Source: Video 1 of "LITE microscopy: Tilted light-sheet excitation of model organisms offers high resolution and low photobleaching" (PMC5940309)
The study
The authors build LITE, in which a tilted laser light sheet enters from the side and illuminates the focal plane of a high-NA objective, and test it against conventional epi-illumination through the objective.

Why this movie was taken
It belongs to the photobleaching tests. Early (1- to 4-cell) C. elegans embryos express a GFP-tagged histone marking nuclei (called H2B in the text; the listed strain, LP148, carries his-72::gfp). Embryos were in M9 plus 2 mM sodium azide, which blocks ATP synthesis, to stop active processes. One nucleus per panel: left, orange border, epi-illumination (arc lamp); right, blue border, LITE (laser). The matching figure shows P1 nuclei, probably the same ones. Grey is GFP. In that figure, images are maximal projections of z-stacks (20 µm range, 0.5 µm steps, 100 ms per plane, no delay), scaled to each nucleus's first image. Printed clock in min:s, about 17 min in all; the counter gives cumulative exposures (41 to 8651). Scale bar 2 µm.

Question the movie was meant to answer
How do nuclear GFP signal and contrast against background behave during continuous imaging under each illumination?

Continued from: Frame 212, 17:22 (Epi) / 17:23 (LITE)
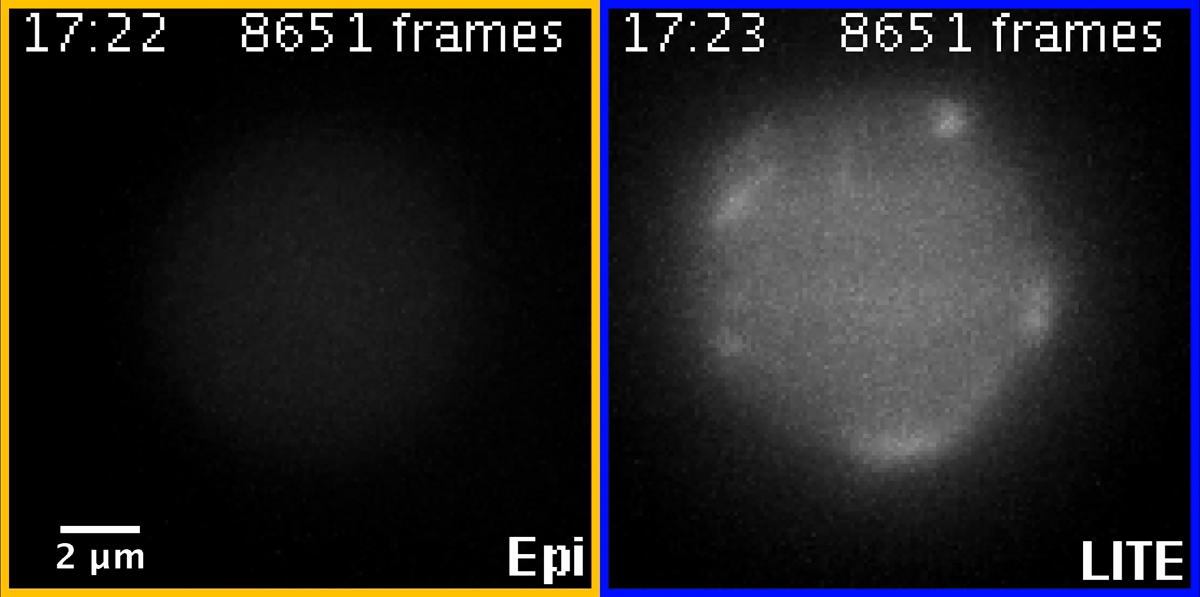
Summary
In each early *C. elegans* embryo nucleus (probably P1), HIS-72::GFP marks chromatin plus any unincorporated histone. Azide blocks ATP synthesis, so import, translation and cell-cycle progression should stall, leaving little fresh GFP to replace bleached chromophores.

At 00:05 both nuclei are round, filled with GFP and free of resolved chromosomes. The epi nucleus then dims smoothly throughout, losing about a quarter of what remains every two and a quarter minutes, without recovery or shrinkage, and is barely visible by 17:22. This nearly exponential decay fits bleaching without resupply. Its cytoplasm never brightens, so chromophore destruction explains the loss better than histone leakage.

The LITE nucleus dims about three times more slowly and remains distinct. From about 03:42 histone-rich foci become visible at its envelope; more appear from about 06:45 and 08:14, and another emerges at about 12:06 and is distinct by 13:20. The strongest foci gain contrast with their surroundings until about 12 minutes, although the nucleus is dimming, then fluctuate around a plateau. From about 14:35 five main regions hold their positions while their shapes vary. Chromatin has probably compacted at the rim, although drift relative to the light sheet may contribute. Neither nucleus visibly enters mitosis in 17 minutes, which fits azide arrest but does not prove it.

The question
For these two nuclei, nuclear GFP fades much faster under epi. In display brightness, the centre of the epi nucleus keeps about 28% of its start at 10:07 and 12% at 17:22, whereas LITE keeps about 62% at 10:08 and 49% at 17:23. A single exponential has a time constant of about 8 min for epi and roughly 24 min for LITE. The difference between nucleus and surroundings falls to about a seventh under epi but only to about half under LITE; frames at 00:05, 03:27, 10:08 and 17:23 show this. Under epi the surrounding haze fades at least as fast as the nucleus, so the nucleus sinks toward darkness rather than being swamped by background.

The movie answers the qualitative question clearly but the quantitative one only partly. Each panel is probably scaled separately, the epi background is clipped to black late in the movie so the nucleus-to-background ratio cannot be trusted there, light doses are not shown, and each condition has one nucleus.

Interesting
1. Histone-rich foci appear along the LITE envelope. Energy loss may compact chromatin there: azide with deoxyglucose compacts HeLa chromatin within 10 minutes (PMC3694102), and 30 minutes without oxygen condenses interphase chromatin and docks prophase chromosomes at the membrane in *C. elegans* embryos (PMC1343549). Moderate confidence in the foci, low in the cause: stalled prophase, light damage or altered illumination remain possible, while a simple focus change is less likely because each image projects a deep z-stack. Test sparsely imaged embryos with and without azide, at matched cycle stages, with a DNA dye and an envelope marker.

2. The LITE nucleus becomes angular, with foci near its corners. Chromatin tethers may hold the envelope while it flattens between them. Low confidence, because projection and uneven illumination affect outlines. Image a lamin or nuclear-pore marker in 3D, then deplete tethers such as CEC-4, LEM-2 or EMR-1.

3. Abundant diffuse signal persists between foci. It may be free histone retained without ATP, or unresolved chromatin. The signal is clear; its identity is not. Measure mobility by FRAP or fluorescence correlation spectroscopy, with and without azide, and compare HIS-72::GFP with a DNA dye.

